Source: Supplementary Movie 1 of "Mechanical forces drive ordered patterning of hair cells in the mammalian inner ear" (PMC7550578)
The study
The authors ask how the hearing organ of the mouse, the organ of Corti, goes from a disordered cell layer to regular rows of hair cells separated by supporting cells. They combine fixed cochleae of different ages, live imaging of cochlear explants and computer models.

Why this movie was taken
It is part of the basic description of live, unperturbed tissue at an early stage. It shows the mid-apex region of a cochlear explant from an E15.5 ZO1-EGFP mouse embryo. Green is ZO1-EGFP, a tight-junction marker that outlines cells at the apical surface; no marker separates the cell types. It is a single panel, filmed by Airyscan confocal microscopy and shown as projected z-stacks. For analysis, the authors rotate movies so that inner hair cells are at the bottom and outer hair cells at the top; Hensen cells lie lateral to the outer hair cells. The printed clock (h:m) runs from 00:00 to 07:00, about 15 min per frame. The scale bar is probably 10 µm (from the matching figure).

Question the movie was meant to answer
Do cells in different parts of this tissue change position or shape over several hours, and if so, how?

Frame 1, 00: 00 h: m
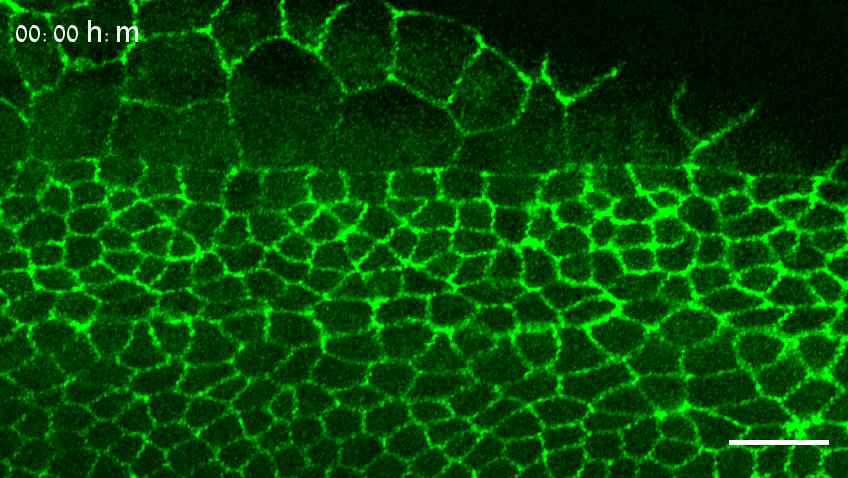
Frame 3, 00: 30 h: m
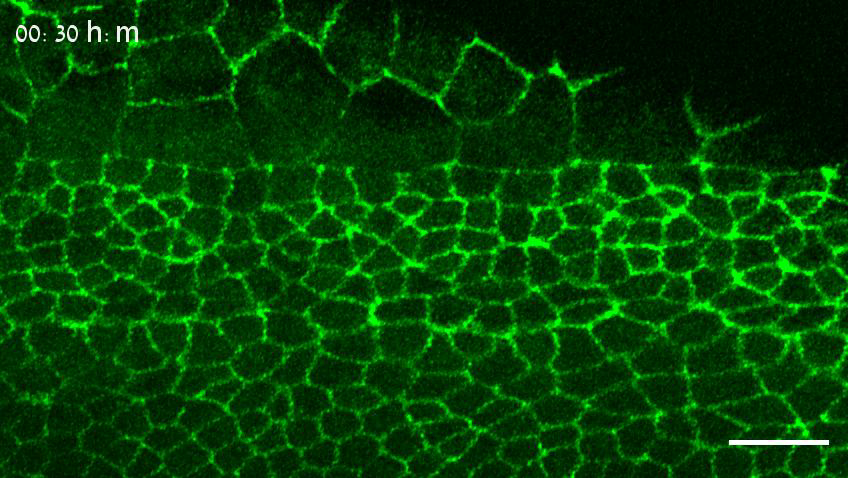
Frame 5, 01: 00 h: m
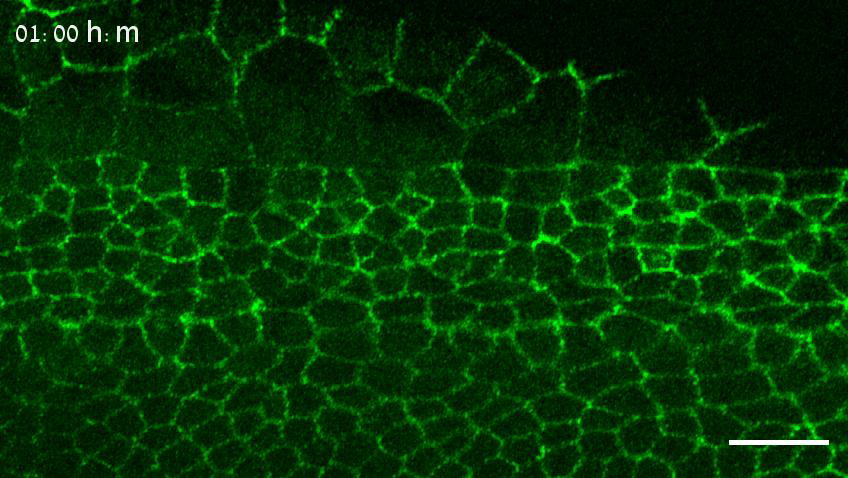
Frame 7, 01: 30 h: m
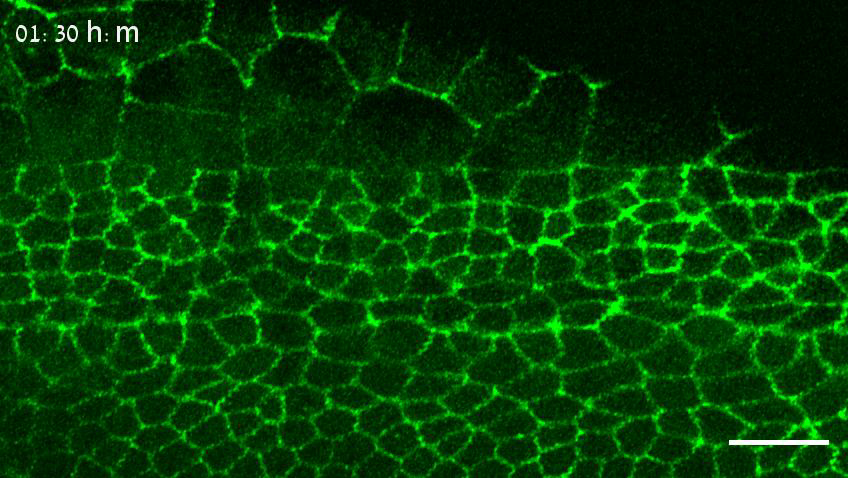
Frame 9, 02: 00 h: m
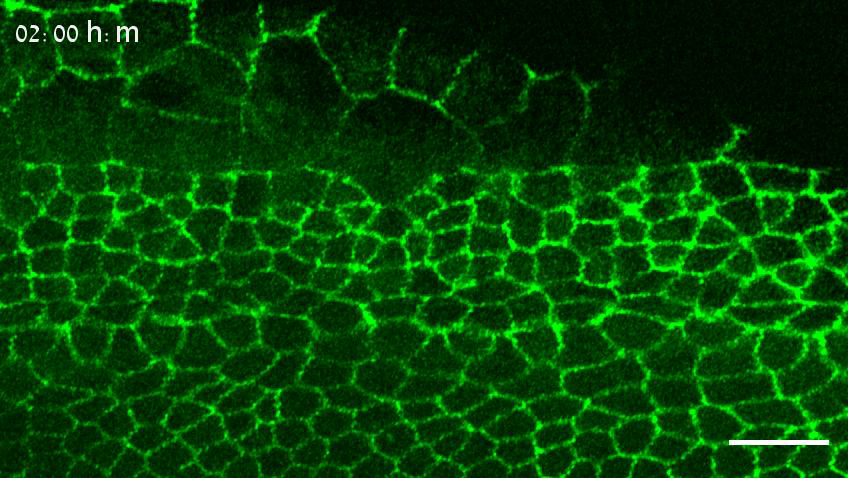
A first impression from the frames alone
In part of the field, shear concentrates at the flattened pillar-like band instead of spreading evenly. Seen: in part of the field the outer hair cell rows travel together by about 8-9 µm and motion drops sharply at the flattened cells. Neighbour exchanges occur beside this band (from about 01:15, 02:15 and 05:00). Inference: the pillar-like cells may act as a slip layer, letting the outer compartment move as a block without dragging the inner row. Their elongation along the flow may be a result of this shear or a feature that permits it. Elsewhere the gradient is more graded, so this is not uniform.

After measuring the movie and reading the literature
Outer hair cell rows slide past pillar cells
In the central part of one live mouse cochlea, outer hair cell rows moved together by about 8-9 micrometres along the organ, and nearly all of that motion disappeared across a strip one or two cells wide beside the pillar cells; whether this is general, and what causes it, is untested.

What cannot be said comes first. This is one E15.5 explant without cell-type markers; exchanges were not counted by row, no force or ablation test exists, and no independent E15.5 movie was available. Movies 3 and 7 are crops of this one.

The organ of Corti must turn a jumble of cells into rows, and the source paper proposes that shear along the organ helps. The first reader noticed that in part of this movie the shear is concentrated in a thin strip. In the central part that holds. Outer hair cell (OHC) rows at y 235-270 moved 8.4±1.3 µm in seven hours (14 cells), a transition row 3.7 µm (6 cells), the flattened row beside the inner hair cells (IHCs) -0.4 µm (8 cells), and the IHCs 0.8 µm (11 cells). A narrow step beats a ramp clearly in 3 of 9 windows. The method does not turn a synthetic ramp into a step, and the step persists through 4 of 4 quarters of the movie.

The measurements that cut against a special role are as important. In 3 of 9 windows a line does as well, and in 3 more the change is broader. At the right, OHC rows shear about as much as the strip. The lateral OHC edge is as steep as, or steeper than, the pillar strip in 9 of 12 columns. So the strip is one of two slip zones, dominant only in the centre. The flattened row touching the IHCs travels with them; slip occurs on its outer side.

The slip-layer idea is not supported. Band cells were flat from the start and did not flatten further, equally flat medial cells show no sharp step, and peak shear does not follow the flattest row (segmentation is imperfect). A strain near two without stretching implies neighbour exchange, but that is inference. The one published exchange I could place, Movie 3 from 01:15, lies just lateral to the strip.

At E17.5 (Movie 2) the change across the pillar row is about 1 µm or less in nearly ten hours, with slip at the Hensen border. That fits a more locked tissue, but age and order are confounded. In the second E15.5 explant (Fig. S3a) medial and lateral halves moved differently from each other, against a general block motion.

The paper partly contains the result: Fig. 2c has the medial half moving about 4.5 of 6-7 µm relative to the pillar row, without locating a step, and its model force rises in proportion to distance. What is new is the local row-by-row profile in one explant. The likeliest reading is ordinary boundary slip.

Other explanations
(1) Graded shear across the OHC region, as the paper words it: a line does as well in 3 of 9 windows and OHC rows shear strongly at x 670-730; rejected in 3 of 9 central windows. As the whole-field description 0.2; as the description of the centre 0.05.
(2) Pillar cells as slip layer: position is close, but the flattened row beside the IHCs moves with the IHCs; shear maximum and flattest row do not correlate over 12 columns (r=0.007, weak test because segmentation is imperfect); equally flat medial cells (width/height 1.30) have no sharp step; the lateral OHC edge is as steep without such a band. 0.12.
(3) Shear flattens the cells: width/height does not rise (-0.18±0.11), and the low-slip left band is as flat (1.25 vs 1.23). Note OHC cells in the block, where shear is low, did elongate slightly (+0.17±0.05), also not as this rival predicts. 0.08.
(4) Artefact: no fixed bright seam near the step, backtracking works, a global drift cannot create relative motion, mean mediolateral drift of tracks 0-0.4 µm. Non-rigid registration of the pillar row (imregdemons) is described for tracking; the row here still moves -4.2 to +2.7 µm across x, so it is not fully pinned, but partial registration or sheet tilt before projection is not excluded. 0.07.
(5) Explant edge or curling contributes: displacement rises to about 20 µm towards the right edge. Untested; 0.35 as contributor.

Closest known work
PMC7550578 (opened; source) is nearest: same movie, same shear, and sliding at another row boundary (Hensen over OHC, E17.5). Left as new: only that, in the central part of this explant, the OHC-to-IHC displacement is concentrated just lateral to the pillar row. PMC7935486 (opened, passages): base-to-apex flow on the lateral side of the cochlear duct imaged around E12.5, driven by ERK waves; similar laterally biased flow, but duct scale and earlier. It cites Driver et al. 2017, which two searches did not retrieve. Abstracts only: PMC6677868 (cell-sliding model), PMC6327856 (adhesion loss between pillar cells, tunnel of Corti), PMC10491406 and PMC12892159 (pillar identity); none reports this slip in its abstract.

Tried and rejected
First correlation run gave no output; redone. Fixed seam near the step: not found. Flattening growing with shear: not found. Flattest row coinciding with peak shear by column: no correlation, weak test. Movies 3 and 7 as replicates: rejected as crops. Not used for magnitudes: Hensen region of the main movie (NCC often below 0.65), Movie 2 above y 340 (NCC 0.26-0.39), main column x=790 (edge, scale-bar mask). Not done: exchange counts by row, including the reader's events at 02:15 and 05:00.

